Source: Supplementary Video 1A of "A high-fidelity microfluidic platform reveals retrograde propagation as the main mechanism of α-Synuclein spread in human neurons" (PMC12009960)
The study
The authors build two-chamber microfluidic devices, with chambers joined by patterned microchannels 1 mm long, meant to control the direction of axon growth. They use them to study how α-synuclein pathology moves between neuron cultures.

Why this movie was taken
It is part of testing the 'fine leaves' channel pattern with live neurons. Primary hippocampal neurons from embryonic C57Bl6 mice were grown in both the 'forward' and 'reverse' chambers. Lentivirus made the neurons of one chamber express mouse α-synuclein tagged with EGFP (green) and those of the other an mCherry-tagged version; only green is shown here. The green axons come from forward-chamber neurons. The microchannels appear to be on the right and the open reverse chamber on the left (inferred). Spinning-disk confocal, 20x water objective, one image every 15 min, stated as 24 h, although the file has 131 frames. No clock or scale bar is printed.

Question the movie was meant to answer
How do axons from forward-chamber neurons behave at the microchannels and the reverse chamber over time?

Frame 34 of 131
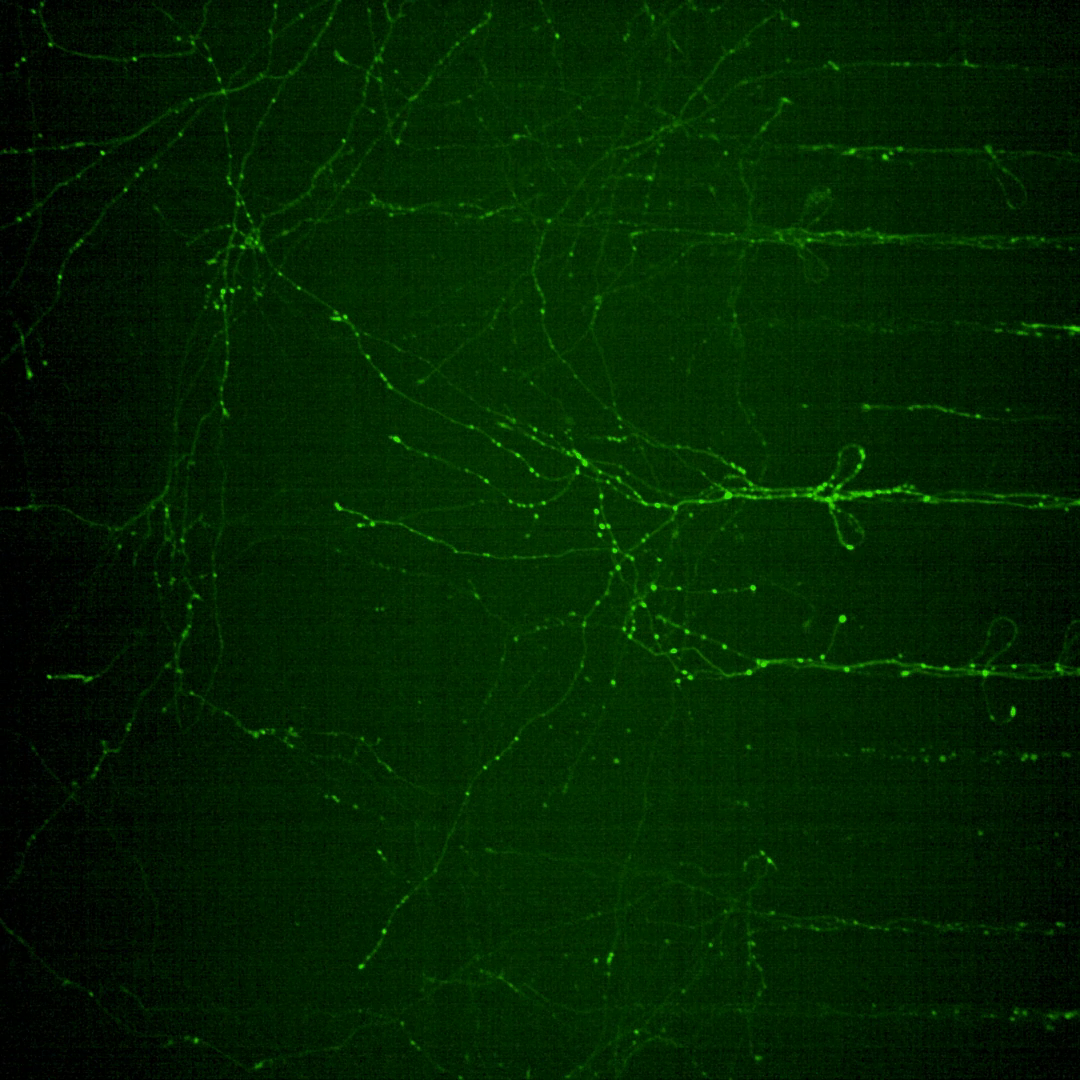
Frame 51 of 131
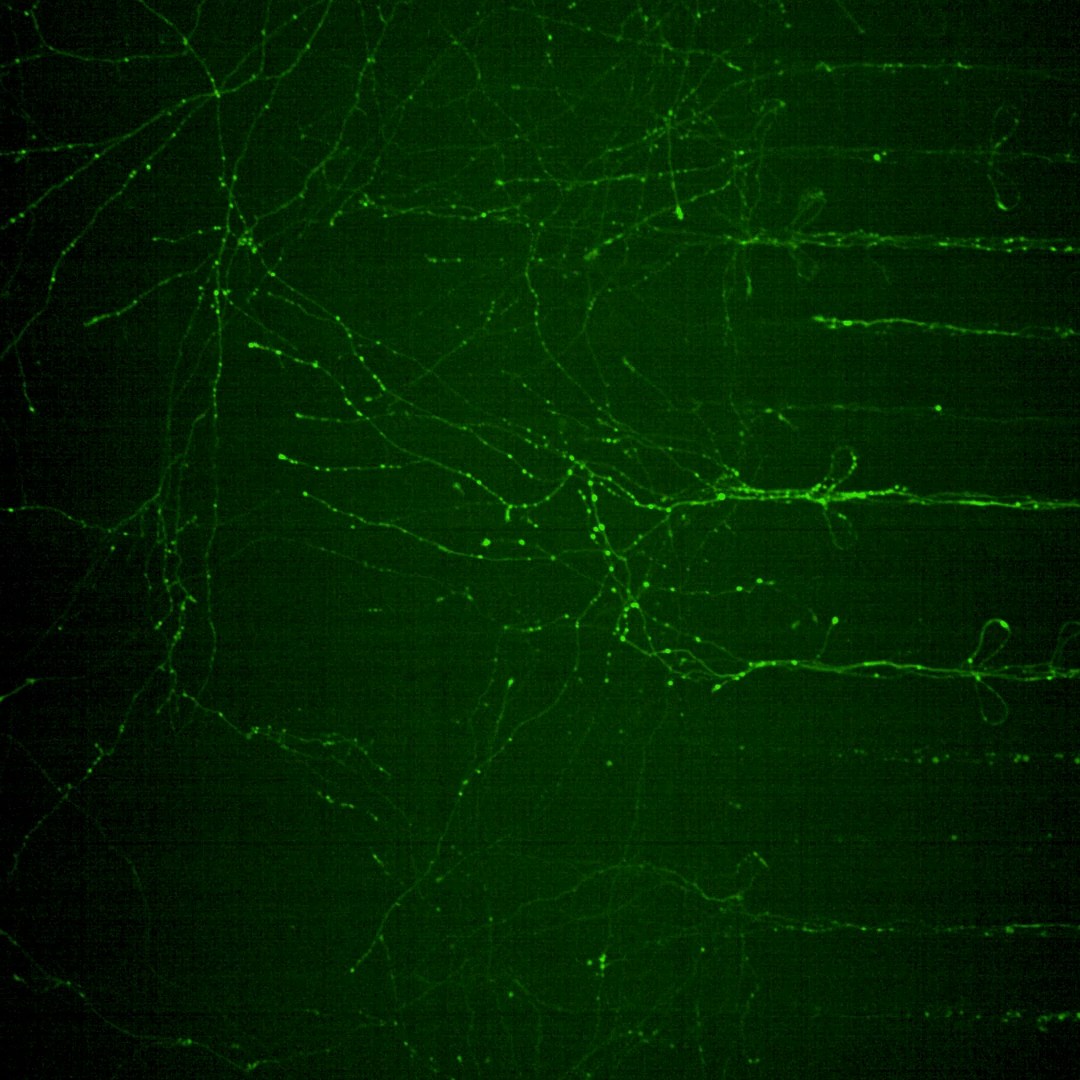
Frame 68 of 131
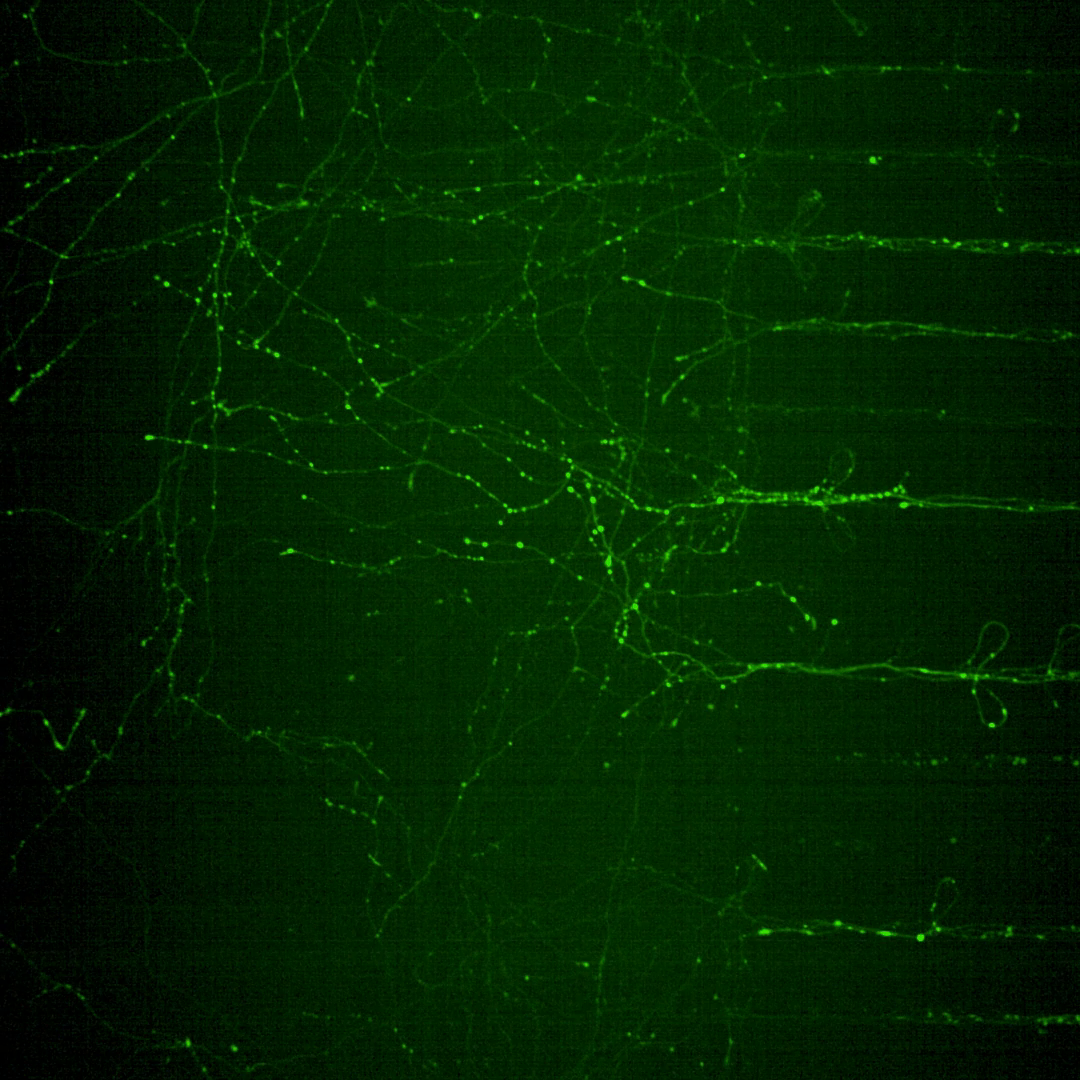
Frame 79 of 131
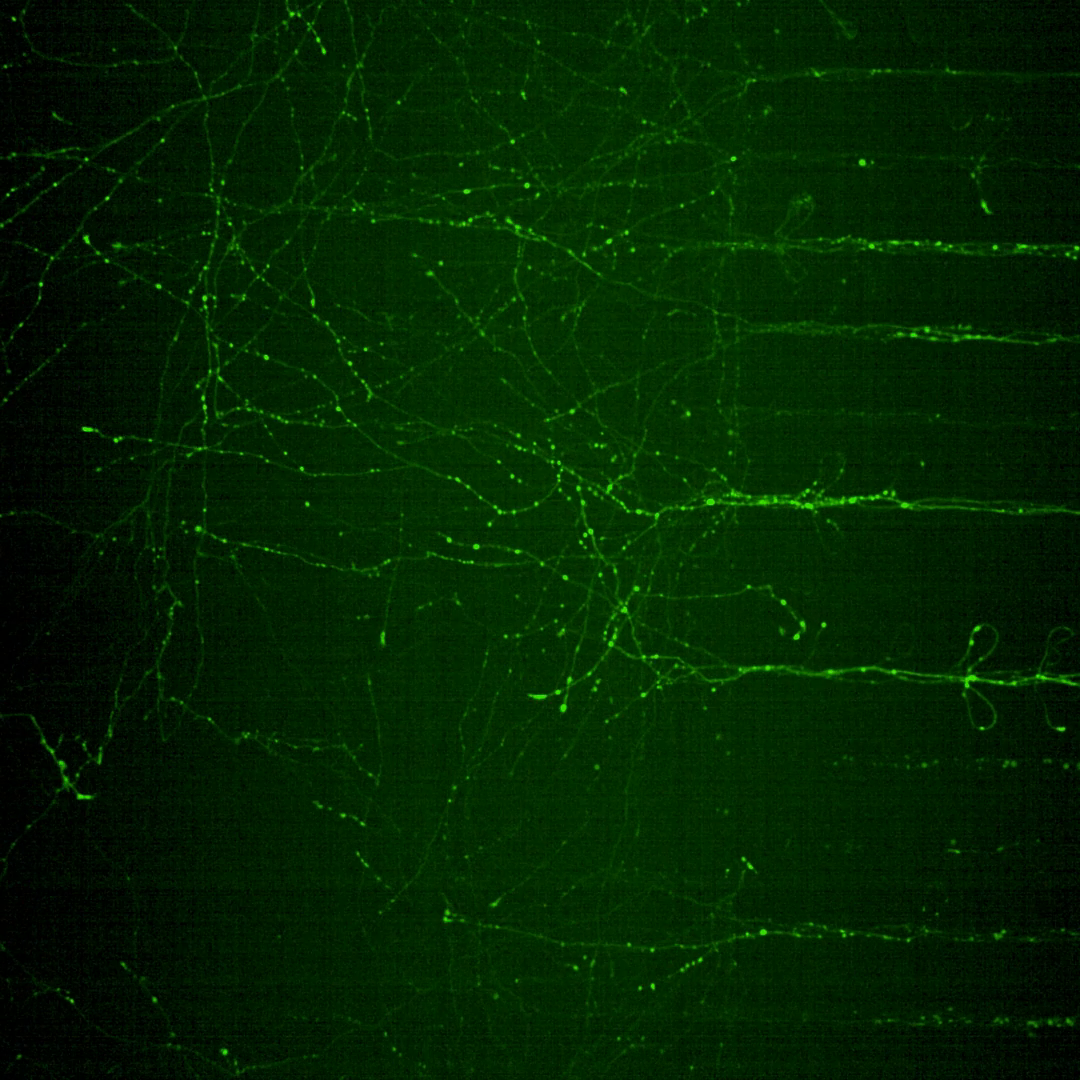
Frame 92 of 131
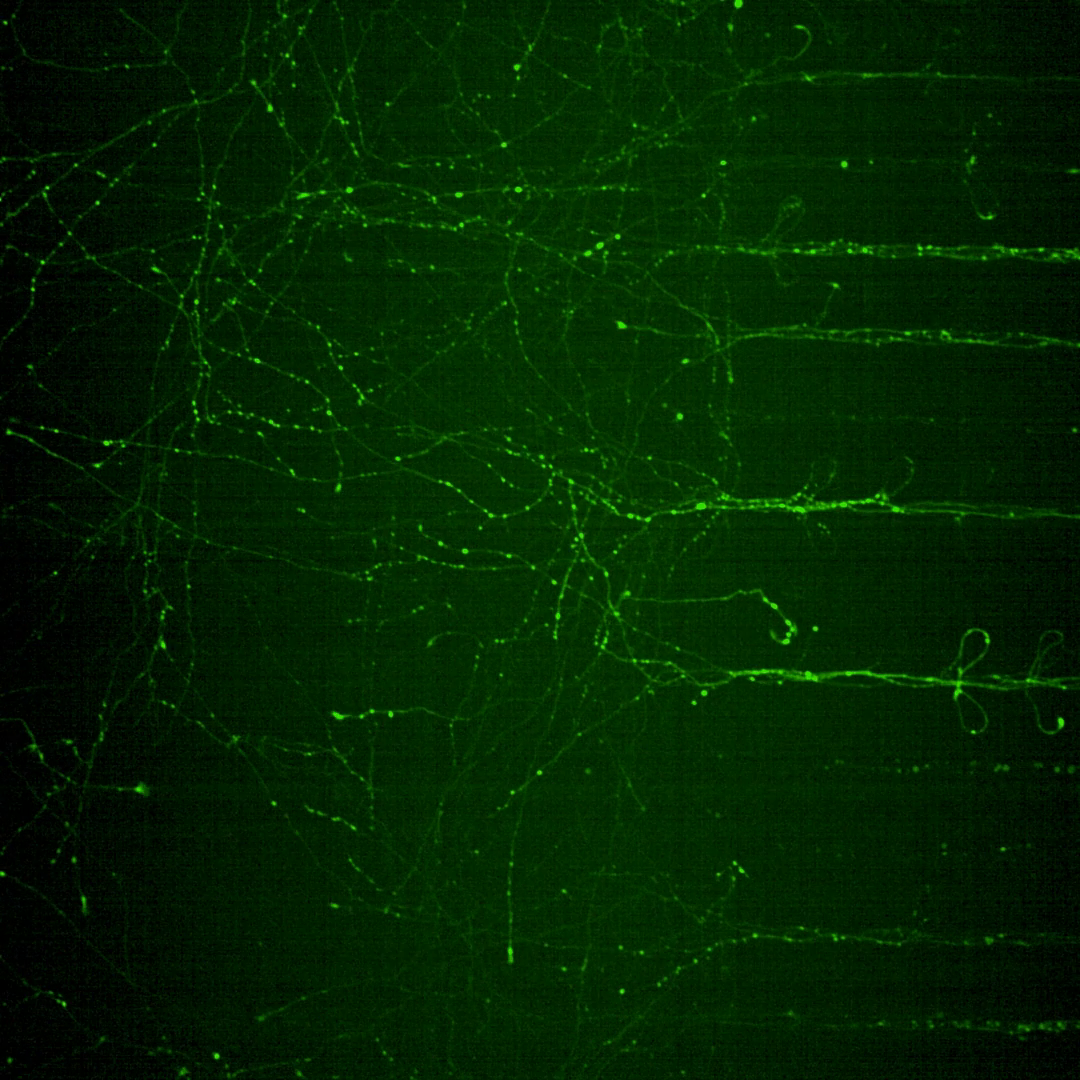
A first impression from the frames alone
A growing tip circulates between paired leaves for about a day instead of leaving the channel. Seen: a bright tip repeatedly outlines the lower leaf, crosses the stem and outlines the upper leaf (clear near frames 51-59, 71, 92, 120 and 130). It keeps growing without being seen to leave this leaf pair. Inference: each leaf exit aims the tip at the opposite leaf's entrance, so the geometry acts as a closed track. This holds back some forward axons and stores extra axon length, a cost of the design that the background does not mention. Several axons taking turns could look the same.

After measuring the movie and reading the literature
One axon tip circles a leaf pair repeatedly
In one of three side-pocket pairs followed, in a channel meant to let axons through in this direction, what looks like a single growing axon end loops in a figure of eight between two opposite pockets for about a day while other axons in the same channel grow past.

What cannot be settled comes first. Many green axons share the stem, so single-axon identity is inferred, and laps were seen in only one of three leaf pairs followed in this movie.

The leaf pattern is meant to catch axons growing backwards while letting forward ones through. Here one green, presumably forward, axon is caught. Its bright tip leaves the upper leaf at frames 1-5, crosses the stem, and probes the lower leaf. After a partial retraction it rounds the lower leaf (21-36), the upper (41-54), the lower (55-71), the upper (75-86) and the lower again (91-120), and is in the upper leaf at the end. The direction never changes. Four of five hand-offs are followed directly; the one at 86-91 stays unresolved, so the same tip is better supported up to frame 86 than after.

This is added axon, not cargo in a fixed loop. The lower leaf is empty ahead of the first lap. On 5 of 5 measured passes the line is brighter behind the tip, at 97-100% of sites, against 32-55% at six times with no passage. Reference dots meanwhile dim.

Geometry is the simplest reason, though untested. A wall-following forward tip leaving one leaf points across the stem at the other; 3 of 3 forward pairs show that crossing. In Video 1B, reverse axons in the one pair followed go round the opposite way, and three of three exits head home without crossing. Two forward pairs cross but show no clear repeat lap, so crossing alone is not circulation. About four other tips pass the lapping pair along the stem: most forward growth there is not held up.

Measurements against a simple growth story: a second tip occupies the lower leaf late, and from 102 to 122 the upper coil is drawn in by about 19 px as the stalled lower tip advances. Stored slack may feed lap 3 (inference).

The paper describes trapping and doubling back for reverse axons only. Fig. 1E, from this movie, and Supp. Fig. 3B show axons in leaves without comment; Supp. Figs 2 and 4 concern reverse axons. The nearest opened paper, PMC5688062, reports neurites that keep growing and turn back in traps. What is left as new is a modest case: an apparent single tip in the permitted direction lapping two opposed traps. Total time is 24-32 h, because the frame interval is uncertain.

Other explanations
1. Relay of different axons: about 25% for frames 21-86, about 50% for the whole series. For: crowded stem, unresolved hand-off at 86-91, second tip at 125-130. Against: four immediate hand-offs, no second leader seen before then. Decisive test (sparse label, faster imaging) cannot be run here.
2. Cargo in a fixed loop: about 5%. For: stationary and backward-moving dots exist on the loops. Against: no loop before lap 1; lasting brightening behind the tip.
3. Rising expression without growth: below 5%. Quiet-time control shows no rise.
4. Drift, focus or display artefact: below 2%.
5. Slack released by the upper coil feeding lap 3: about 40% as a partial cause; cannot explain laps 1 and 2.

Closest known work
Nearest opened: PMC5688062 (keyword passages). Time-lapse of neurites in asymmetric channels with traps: some do not stop or retract, keep elongating, turn up to 180 degrees, and can leave traps. Same: persistent growth and turning in traps. Differs: mainly backward-growing neurites; forward ones grew 'without any visible resistance'. Its videos were not seen.
PMC12009960 (source, opened): reverse axons trapped in or returned by leaves.
PMC13174506 (keyword passages): prohibitive-direction axons enter traps and reroute; permissive ones 'easily bypass' them.
PMC11497309 (abstract only): axons follow edges and avoid sharp turns.
Left as new: an apparent single tip in the permitted direction lapping two opposed traps. Searches 25, 26, 31-33, 38, 39 found no such report; non-open edge-guidance papers could not be checked.

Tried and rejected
Drift, saturation and duplicate-frame checks: only slow drift and a repeated last frame. Moving cargo and general brightening rejected by before/after signal with a quiet-time control. Second forward pair: crosses once, lower loop partly contracts, a later tip re-enters; no clear second lap. Right-hand pair: one lower pass and crossing, then stall. Close look at 86-91 did not resolve the hand-off. Video 1B: no crossing in the pair followed; most other pairs too dense to follow. Frame timing from figure panels only approximate.

